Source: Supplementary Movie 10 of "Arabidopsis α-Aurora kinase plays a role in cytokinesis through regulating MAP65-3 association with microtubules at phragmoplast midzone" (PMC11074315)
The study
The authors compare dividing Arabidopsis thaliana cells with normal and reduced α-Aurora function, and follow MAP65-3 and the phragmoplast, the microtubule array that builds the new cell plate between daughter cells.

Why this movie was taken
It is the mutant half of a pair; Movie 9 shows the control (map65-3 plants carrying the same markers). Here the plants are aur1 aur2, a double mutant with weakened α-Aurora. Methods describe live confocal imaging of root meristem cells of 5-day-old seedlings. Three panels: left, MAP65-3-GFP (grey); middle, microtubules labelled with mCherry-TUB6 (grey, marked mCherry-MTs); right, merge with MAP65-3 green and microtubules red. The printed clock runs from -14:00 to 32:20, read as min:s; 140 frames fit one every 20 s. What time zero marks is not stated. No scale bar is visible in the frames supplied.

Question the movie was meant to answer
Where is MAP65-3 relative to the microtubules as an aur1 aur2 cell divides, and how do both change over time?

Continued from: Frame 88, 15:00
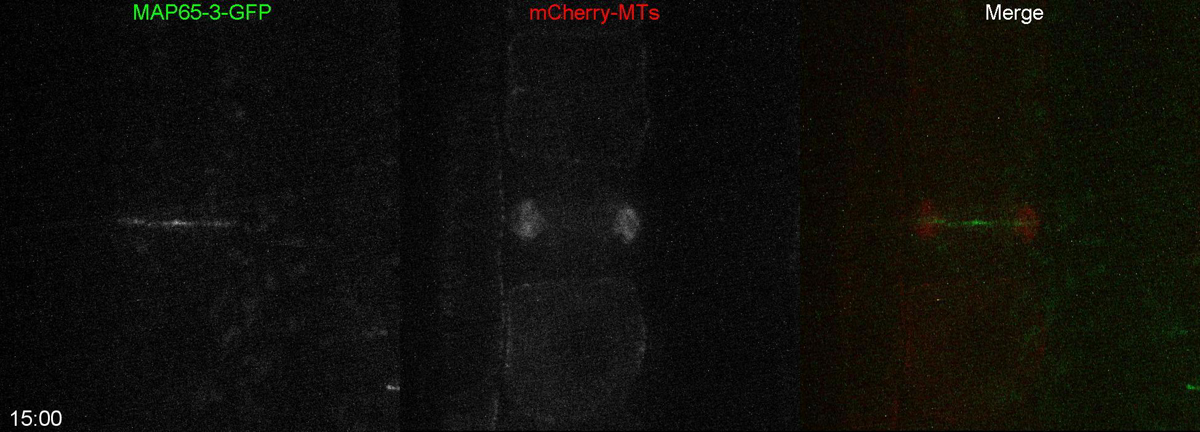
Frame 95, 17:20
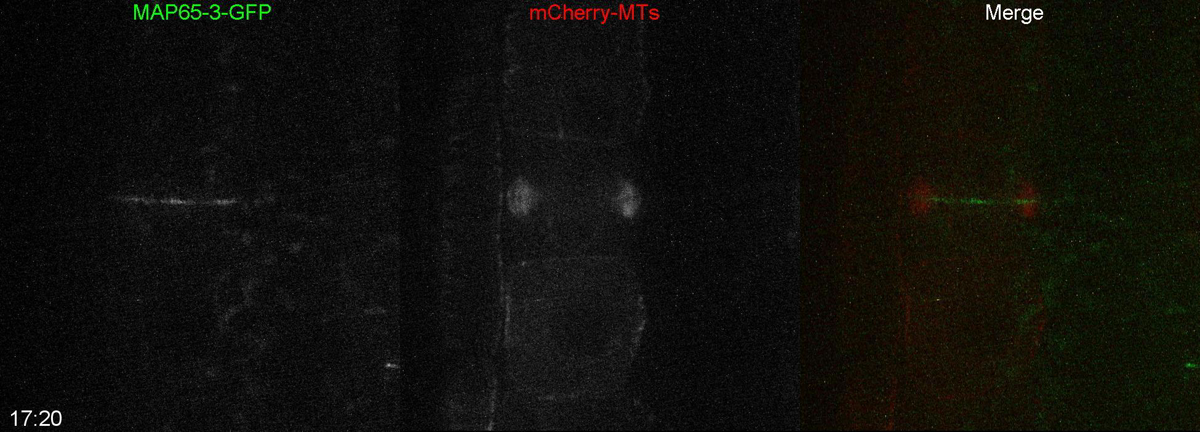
The phragmoplast ring keeps widening at a slow, fairly steady pace as it nears the parental walls. Relative to its own cell, the two mCherry-TUB6 margins separate by about 5–6% over these 140 seconds. The advance is now uneven: the margin facing the long, continuous file boundary closes most of its remaining gap, while the opposite one moves much less and becomes narrower. Neither clearly contacts the wall.

Between about 15:40 and 16:40 a small microtubule spur trails inward from the first margin at the division plane, then is lost by 17:20. It is probably a last group of older microtubules being dismantled behind the advancing edge, so clearance still operates in this mutant.

MAP65-3-GFP lengthens with the ring and becomes more even as its central peak subsides, yet it still crosses the interior where microtubules are barely detectable. The control cell at this time has almost emptied the same region of MAP65-3. That strengthens the mismatch seen earlier, but whether the retained MAP65-3 sits on tiny overlaps or on the young cell plate remains unresolved, and its link to weakened α-Aurora remains a hypothesis supported by one pair of cells.

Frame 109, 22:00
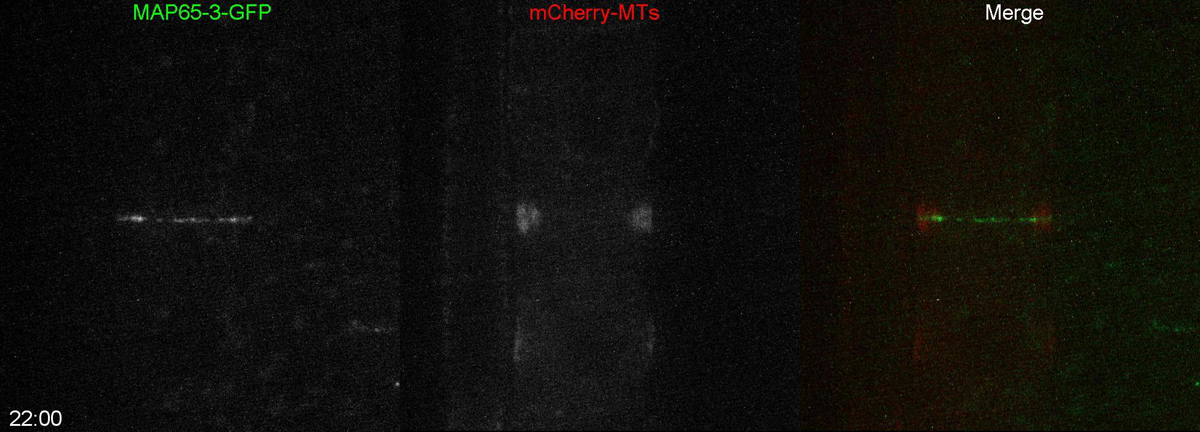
The phragmoplast ring is probably reaching the parental cortex, the last phase before the cell plate fuses with the side walls. The two mCherry-TUB6 margins separate by about 8% over these 280 seconds, but all of that comes before about 21:00, at much the same pace as earlier and mostly on the side away from the file boundary; after that the span no longer grows. Their rounded outer faces flatten, first opposite the long file boundary at about 19:40–20:20, then on the boundary side by 21:20, nearly in line with the neighbour's cortical microtubules. Edge growth has therefore probably run out of space. Contact itself isn't resolved, and the dimmer, shorter margins at 22:00 could reflect focus as much as disassembly.

MAP65-3-GFP now breaks into bright segments with weaker gaps. Its strongest segments lie at the inner, trailing faces of the two margins, the brighter beside the file boundary, with a weaker stretch reaching the outer edge. MAP65-3 is therefore gathering where the margins have come to rest, while some interior sites release it. Still, segments persist across an interior with almost no detectable microtubules, at roughly two thirds of the marginal level, against about a seventh in the control cell a minute earlier. This is uneven retention rather than a preserved central peak, and it fits weakened α-Aurora slowing release.

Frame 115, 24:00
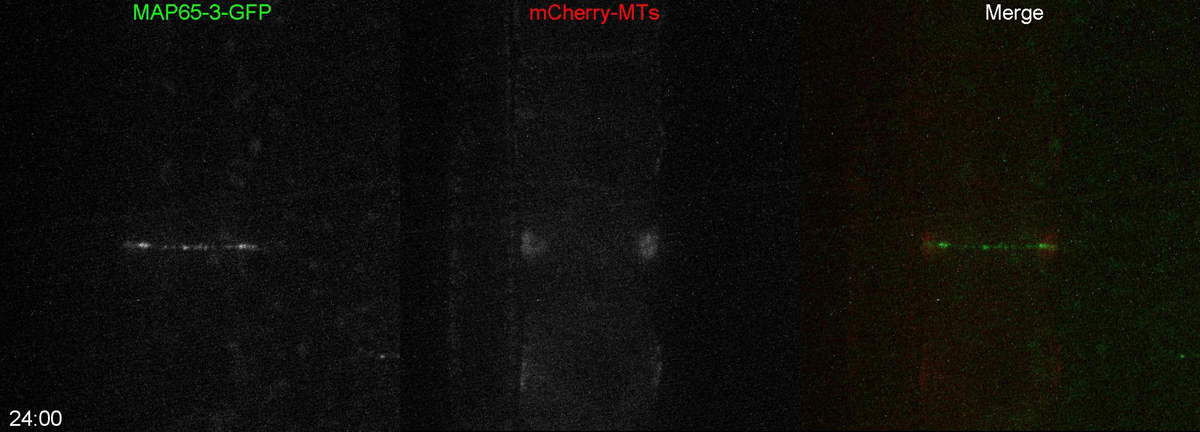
The phragmoplast ring has essentially stopped widening, as expected if its edges have run out of room at the parental cortex. Over these two minutes the MAP65-3-GFP line keeps its length and the two mCherry-TUB6 margins separate by no more than 2–3%, while the whole root drifts along its axis. Both margins end somewhat smaller and dimmer. The one beside the file boundary fades most by 23:40 but partly recovers at 24:00, so steady disassembly isn't established; the cell's focal plane is probably also shifting.

MAP65-3 now has strong segments in both margins, with the boundary-side one near the trailing, inner face of its microtubules. The interior is reduced to weaker beads separated by gaps. This supports gradual, patchy release from older sites, slower than microtubule loss there. The surviving beads may mark tiny overlaps or the cell plate itself. The control cell had already cleared most of its interior MAP65-3 several minutes earlier, so weakened α-Aurora may be what prolongs them.

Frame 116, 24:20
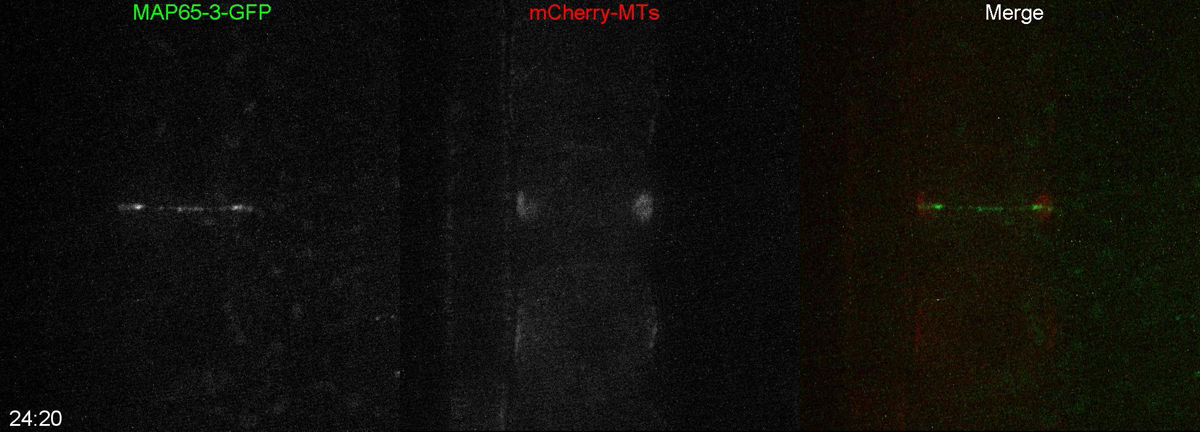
The phragmoplast keeps its near-arrested ring form over these 20 seconds. The dividing cell and its larger neighbour's cortical microtubules are displaced together along the root axis, so this is root or stage movement rather than migration of the division plane. Within the cell, the span between the outer faces of the two mCherry-TUB6 margins and the length of the MAP65-3-GFP line are unchanged within error, as expected if the ring has reached the parental cortex.

The margin beside the file boundary now looks like a narrow strip along that edge with a dimmer inner shoulder. This could mean its inner microtubules are being lost first, but one frame after such a jump may simply show a slightly different plane. MAP65-3 still has its strongest segments at both margins, the boundary-side one over that inner shoulder, and weaker beads still cross the interior. Release from older sites has not measurably advanced, so the interval adds nothing on the role of weakened α-Aurora.

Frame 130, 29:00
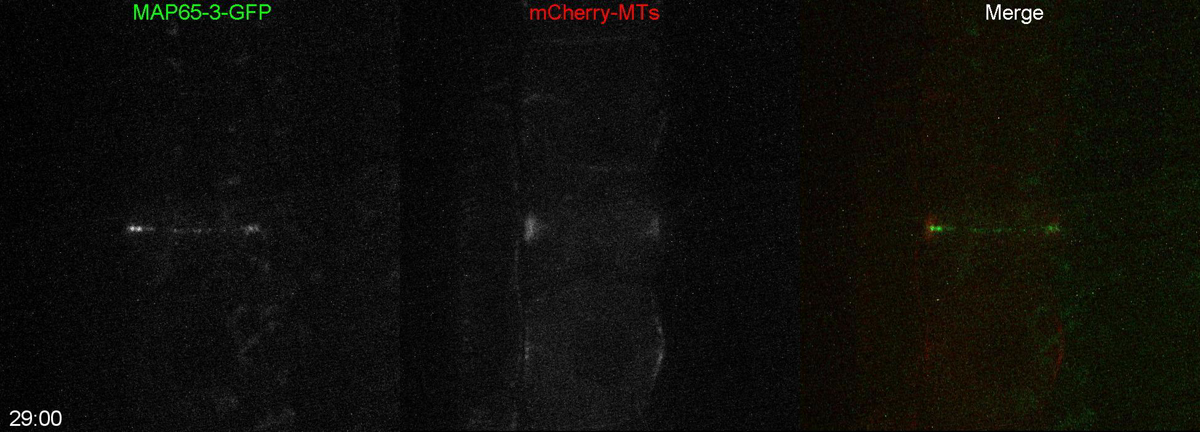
The phragmoplast has stopped expanding and is now probably being dismantled unevenly. The span between its two mCherry-TUB6 margins stays constant within error over these 280 seconds. The margin away from the file boundary flattens against the cell edge at 25:00, then steadily shrinks and dims to a faint wedge by 29:00. The larger neighbour's cortical microtubules on that same side stay bright, so bleaching or general defocus is unlikely to explain all of it, though a tilted plane could contribute. The likely cause is microtubules depolymerising where the cell plate has met the parental cortex. The boundary-side margin remains dense, so the thin strip I read as possible inner loss at 24:20 was temporary.

MAP65-3-GFP follows this asymmetry: its boundary-side segment becomes a close pair of spots and brightens by about half, so overlaps there are still gaining the cross-linker, while the opposite one weakens. Interior beads are dimmer than at 24:20, a drop that comes largely within the first minute and so partly reflects focus, but they still cross the microtubule-depleted centre. Release is therefore advancing yet incomplete. The control cell had little MAP65-3 left in its interior by 21:00, which fits slower release when α-Aurora is weakened.

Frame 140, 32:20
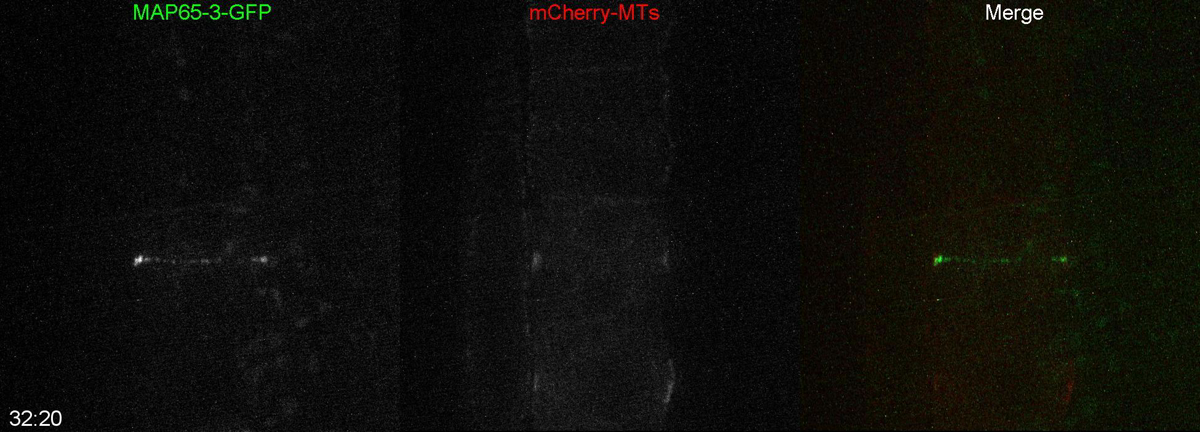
The phragmoplast is now being dismantled on its second side too, so the unevenness at 29:00 was largely a difference in timing. The mCherry-TUB6 margin beside the file boundary, still dense at 29:00, shrinks and dims steadily to a small remnant, and the opposite wedge is reduced to a faint spot. The boundary's own microtubules also fade and an end wall becomes clearer, so focus or bleaching contributes, but the margin's loss of height fits depolymerisation at the parental cortex.

MAP65-3-GFP outlasts most of these microtubules. Its boundary-side pair of spots merges into one compact focus at the cell edge that stays at least as bright as before while the microtubules under it fade, the opposite segment condenses, and the line's length is unchanged. Residual overlaps are probably collapsing at the cortex, where the plate would fuse. Weak interior beads persist, with a gap before the far margin, so release is unfinished when the movie ends. Assembly, expansion and microtubule clearance all occurred in this mutant. What differs from the control cell is that interior MAP65-3 lingers long after its microtubules have gone, so weakened α-Aurora probably slows MAP65-3 release, though one cell of each genotype cannot prove it.

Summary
A plant cell divides by building a phragmoplast, two opposing microtubule sets that guide vesicles to the cell plate. MAP65-3 cross-links antiparallel overlaps at its midzone. In this aur1 aur2 root cell, a microtubule shell at -14:00 fills into a bundled spindle, temporarily lopsided near -08:00. MAP65-3 is barely above background until faint streaks appear on the bundles from about -06:20. The spindle lengthens between -04:00 and -02:40, when anaphase probably begins, and MAP65-3 gathers at the equator, becoming a nearly continuous midline by 01:00. The oblique disc turns square to the file by about 07:00 while it widens, fast at first and then gradually slower, without a lasting pause. From 06:40 the central microtubules clear and a ring takes shape, probably by growth at the edge and loss behind. Widening stops at about 21:00, probably at the side walls. The margins then shrink, first away from the file boundary (by 29:00), then beside it (by 32:20). MAP65-3 lingers in the interior, breaking into beads, and persists as foci at both edges at the end.

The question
The movie answers this clearly for where and when, and partly for mechanism. MAP65-3 is undetectable above background on the early spindle (-14:00) and occupies a thin midline between the two microtubule sets once the phragmoplast forms (05:00). The distributions then diverge. At 09:20 microtubules are concentrated in the margins while central MAP65-3 is about three times its marginal level; at 22:00 it still crosses an interior with almost no detectable microtubules; at 32:20 beads and edge foci outlast most of the array. In the control cell of Movie 9, MAP65-3 and microtubules leave the centre together: at similar clock times the central MAP65-3 is about 0.7 of the marginal level (09:40), a quarter (15:00) and a seventh (21:00), against about 3, nearly 2 and 0.9 in this mutant cell. Central microtubules clear at least as early here as in the control, so the delay concerns MAP65-3 rather than microtubule loss. Weakened α-Aurora is the likely cause, but this is one cell of each genotype, with drift, bleaching and an unstated time zero, and only the control lacks native MAP65-3.

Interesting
1. MAP65-3 lags at the advancing edge. The midline stops lengthening from about 03:40 to 06:00 while the microtubules keep spreading, and the margins stay MAP65-3-poor until about 20:00, whereas the control's margins are rich in it. MAP65-3 held in the centre may be unavailable to the edge. Fairly sure of the pattern, unsure of the cause. Test: photoconvert central MAP65-3 and ask whether it reaches the margins, in mutant and control.

2. Interior MAP65-3 becomes beaded as it fades (22:00–32:20). Beads mostly keep their places for a minute or two, drifting with the cell rather than moving outward with the ring, which suggests MAP65-3 left behind. They could mark short surviving overlaps or sites on the cell plate. In Movie 11, another aur1 aur2 cell, MAP65-3 spots lie along the FM4-64-stained plate, so the location is clear but not what holds them. Test: depolymerise microtubules with oryzalin and see whether the beads stay.

3. The two margins are dismantled minutes apart, and MAP65-3 beside the file boundary brightens even as its microtubules shrink (25:00–31:00). Local contact between plate and cortex may trigger disassembly; attachment is known not to be synchronous around the plate [PMC10355833]. Low to moderate confidence, because the ring may be tilted and focus shifts. Test: take 3D stacks with plasma-membrane and plate markers, and compare contact and disassembly times across many cells of both genotypes.

